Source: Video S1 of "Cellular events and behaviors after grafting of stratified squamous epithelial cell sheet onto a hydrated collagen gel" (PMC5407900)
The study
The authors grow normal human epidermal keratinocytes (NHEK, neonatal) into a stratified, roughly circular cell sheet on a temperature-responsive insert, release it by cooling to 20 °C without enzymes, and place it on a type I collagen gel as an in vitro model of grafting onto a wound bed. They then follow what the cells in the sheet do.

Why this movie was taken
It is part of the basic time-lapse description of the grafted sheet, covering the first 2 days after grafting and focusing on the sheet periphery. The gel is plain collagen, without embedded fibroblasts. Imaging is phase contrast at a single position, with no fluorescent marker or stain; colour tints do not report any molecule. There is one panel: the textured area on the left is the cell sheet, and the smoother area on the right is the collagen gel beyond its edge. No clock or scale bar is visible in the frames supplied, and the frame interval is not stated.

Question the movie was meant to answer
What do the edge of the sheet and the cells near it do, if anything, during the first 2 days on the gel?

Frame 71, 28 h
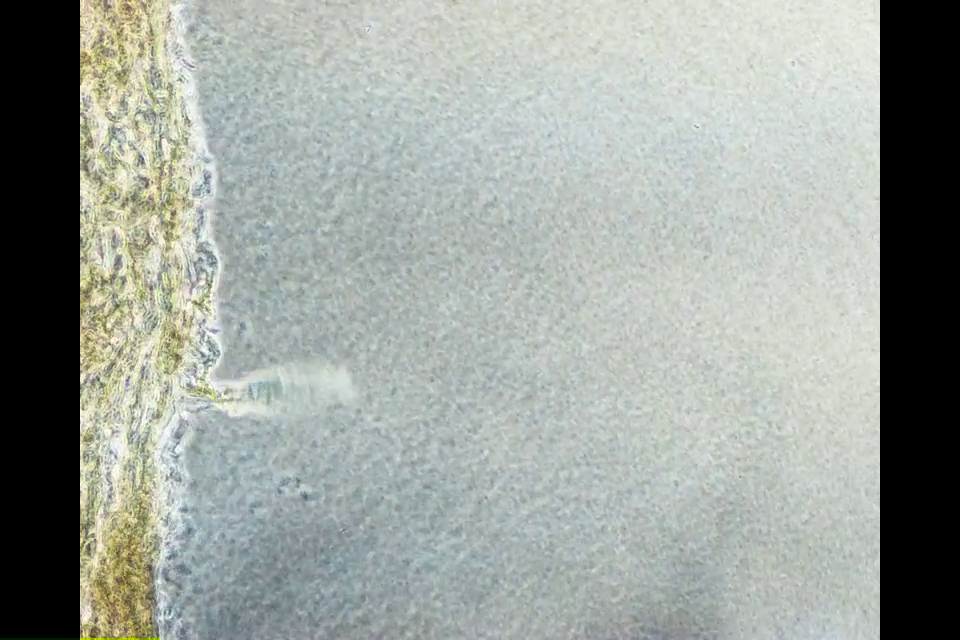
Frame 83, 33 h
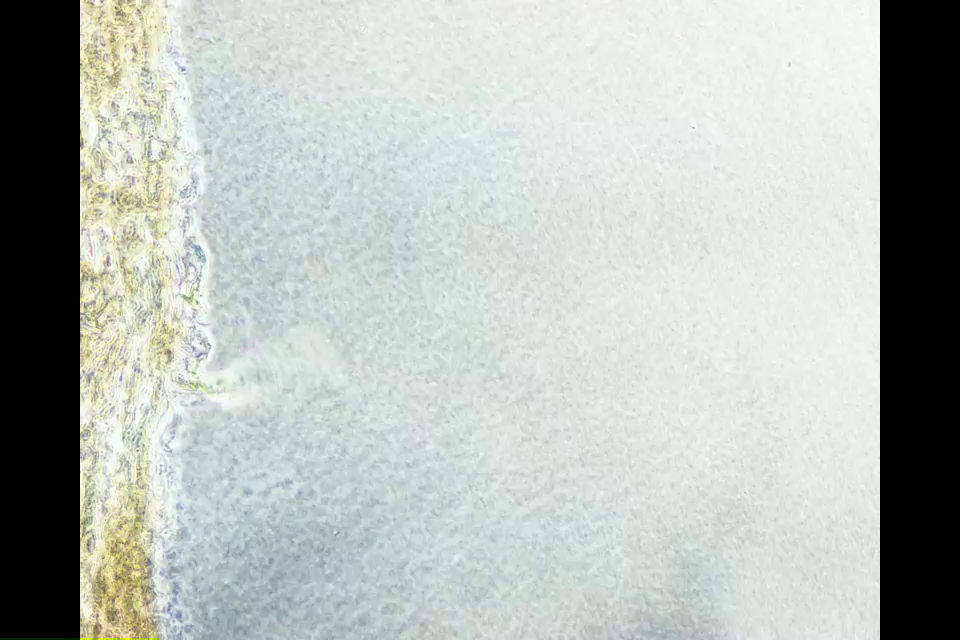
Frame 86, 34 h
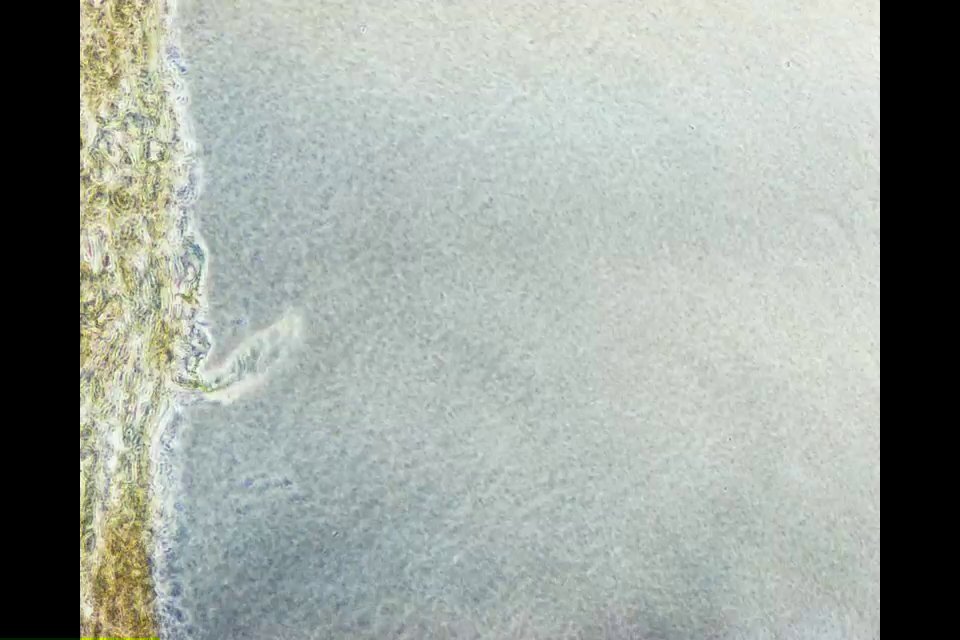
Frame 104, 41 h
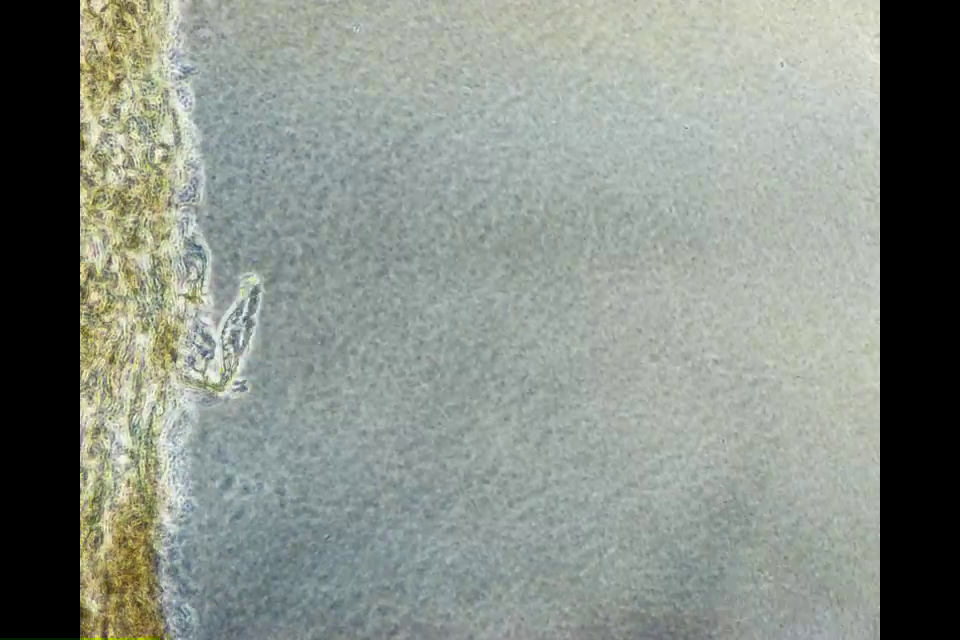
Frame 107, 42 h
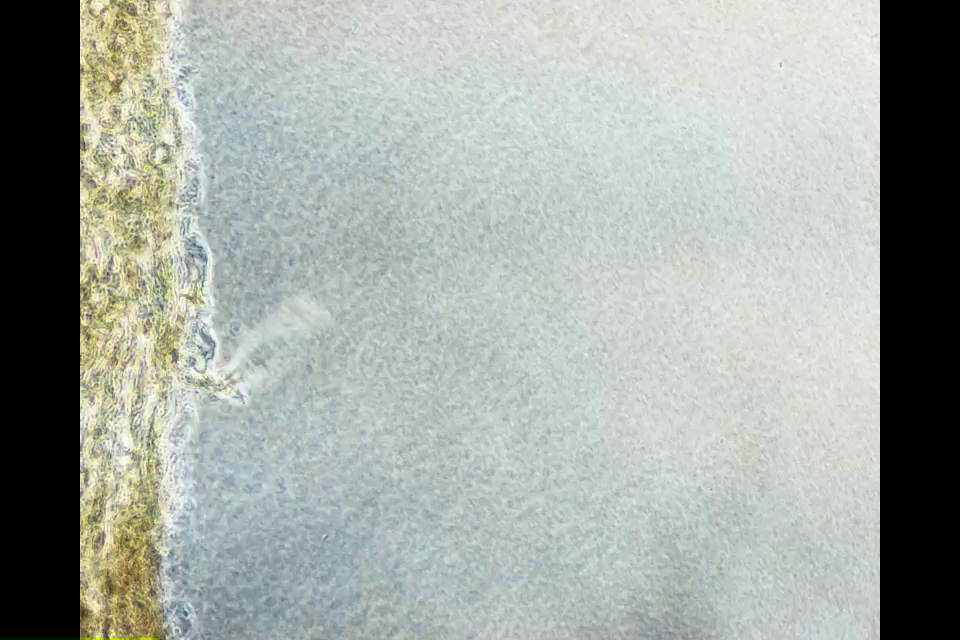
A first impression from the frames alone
Contracted sheet reverses direction and re-expands as a unit, without a lamellipodial front. Seen: the margin retreats for about 28 h, comes to rest around 34 h, then moves outward to 48 h. Folds, fringe cells and deeper tissue keep their order while the gel creeps the other way. Known: free keratinocyte edges usually advance by protrusion of edge cells, and lifted sheets shrink by actomyosin tension. Inference: because deeper tissue reverses along with the edge, the drive may lie in the body of the sheet, such as loss of tension, flattening, or hidden basal cells crawling underneath and carrying the upper layers. A slow mechanical switch from contraction to spreading would matter for graft take. Shared drift does not explain the opposed movements of gel and tissue, but a focus-dependent edge shift could add to the small outward gain.

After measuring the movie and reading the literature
Grafted skin-cell sheet stops shrinking and moves outward
In both movies of the first two days (one sheet each), a grafted sheet of skin cells shrinks for more than a day and then its visible rim starts sliding outward; bottom-layer cells crawling on the gel are the likely but untested cause.

Two limits come first. No movie has a basal marker, inhibitor or side view, so mechanism is untested. The test available in the pixels, whether a wider edge fringe predicts an earlier turn, was not significant (rho -0.35, p 0.13 over 20 overlapping rows).

The reversal itself is solid. S1 has 41 distinct images. Tissue moves inward at about 3-5 px per 1.2 h early and outward at 0.7-2 px by 38-48 h, in 23 of 23 rows. Folds, fringe and deeper tissue turn together. Interior texture turns as well as the outline, and sharpness is steady apart from one image, so focus is not the cause. S5, a second sheet on fibroblast gel, also reverses: 19 of 22 rows, at 41-45 h, with its gel nearly still.

Three parts of the first reading change. The late gel motion is nearly uniform, hence mostly drift; removing it makes the S1 advance larger and its turn earlier, 24 h at the bottom of the field to 32-35 h higher up. The visible S1 rim does not re-expand: radial strain, clearly negative in retreat, is near zero in the advance, so the rim is translated. And a pale fringe lies beyond the dense edge below the tag before that edge turns; lamellipodia are too small to judge. The order along the margin and the lack of stretching hold for S1 only; S5 shows neither consistently.

The likeliest account is basal cells gripping and crawling while upper-layer contraction fades. Inward gel strain builds during retreat and then holds while the sheet advances, which fits maintained pulling better than passive pushing, although permanent gel deformation would look the same. Day-1 and day-7 staining in the paper agrees. Tension loss or pushing from the sheet body remains a serious rival, because the S1 rim is not stretched and its interior is slightly faster than its edge in mid rows.

The source paper already reports shrinkage followed by basal-led outward migration, but at days 2-4, and calls the early stage continuous slight shrinkage. Figures 3-7, S2 and S3 do not plot the early reversal. Other opened work covers contraction of free sheets and basal-led wound closure. What remains is an earlier, measured reversal in 2 of 2 day 0-2 movies: a modest addition to a known sequence.

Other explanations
1. Tension loss or pushing from the sheet body, rim passive: about 0.3. For: no radial stretching in the S1 rim; mid rows move faster inside (1.9-2.0) than at the edge (about 1.4 px/step); fringe width does not predict turning. Against: inward gel strain does not relax; in S5 the rim shows positive strain, +0.64±0.24 %/step, at 36-41 h, just before the turn; the S2 apron extends well beyond the band.
2. Stage or gel drift: below 0.03. Against: correction enlarges the S1 effect; S5 gel is nearly still.
3. Focus-dependent edge shift: below 0.03. Against: interior texture moves too and sharpness is steady.
4. Elastic recoil of the gel: about 0.03. Against: inward gel strain holds at -5.8 to -5.9 px with no recoil.
5. Lamellipodia at the edge alone: not resolvable; about 0.05. Against: no radial stretching of the S1 rim.

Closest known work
Nearest: PMC5407900 (source, opened): the same shrink-then-migrate sequence and the same basal-led explanation. Left as new: a reversal already inside the first 2 days in 2 of 2 movies, measured, and translation without radial stretching of the rim in one of them.
PMC3599259 (opened, passages): dispase-lifted keratinocyte sheets contract at once, less with blebbistatin, and continue over 48 h; free sheets, no reversal in the passages read.
PMC7723264 (opened, passages): mouse scratch wounds, basal cells start at about 20 h while suprabasal cells stay; also reviews basal cells dragging suprabasal sheets. Differs because dense tissue moves here.
PMC8786814, PMC12442610, PMC4893800: abstract openings only; general analogues.

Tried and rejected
Fringe as predictor of the turn: not significant, so the earlier claim that the turn starts where a fringe has gripped the gel is withdrawn.
Far-gel reference in checks: windows crossed the static black border, now located at column 879; those far-gel values and the a check cumulative strain are discarded. Checks (to x=780) and 40 (clean borders) replace them.
No-stretch as a general result: S5 gives -0.75±0.18, then +0.64±0.24, then -0.25±0.15 %/step (windows 24-36, 36-41, 44-48 h), so it is limited to S1.
Propagating turn as a general result: S5 rows turn at 41-45 h without the same order.
Fringe width: noisy.
S2 and S6 gel windows are overrun by cells midway; later values unused.
The waving tag was not used as evidence.

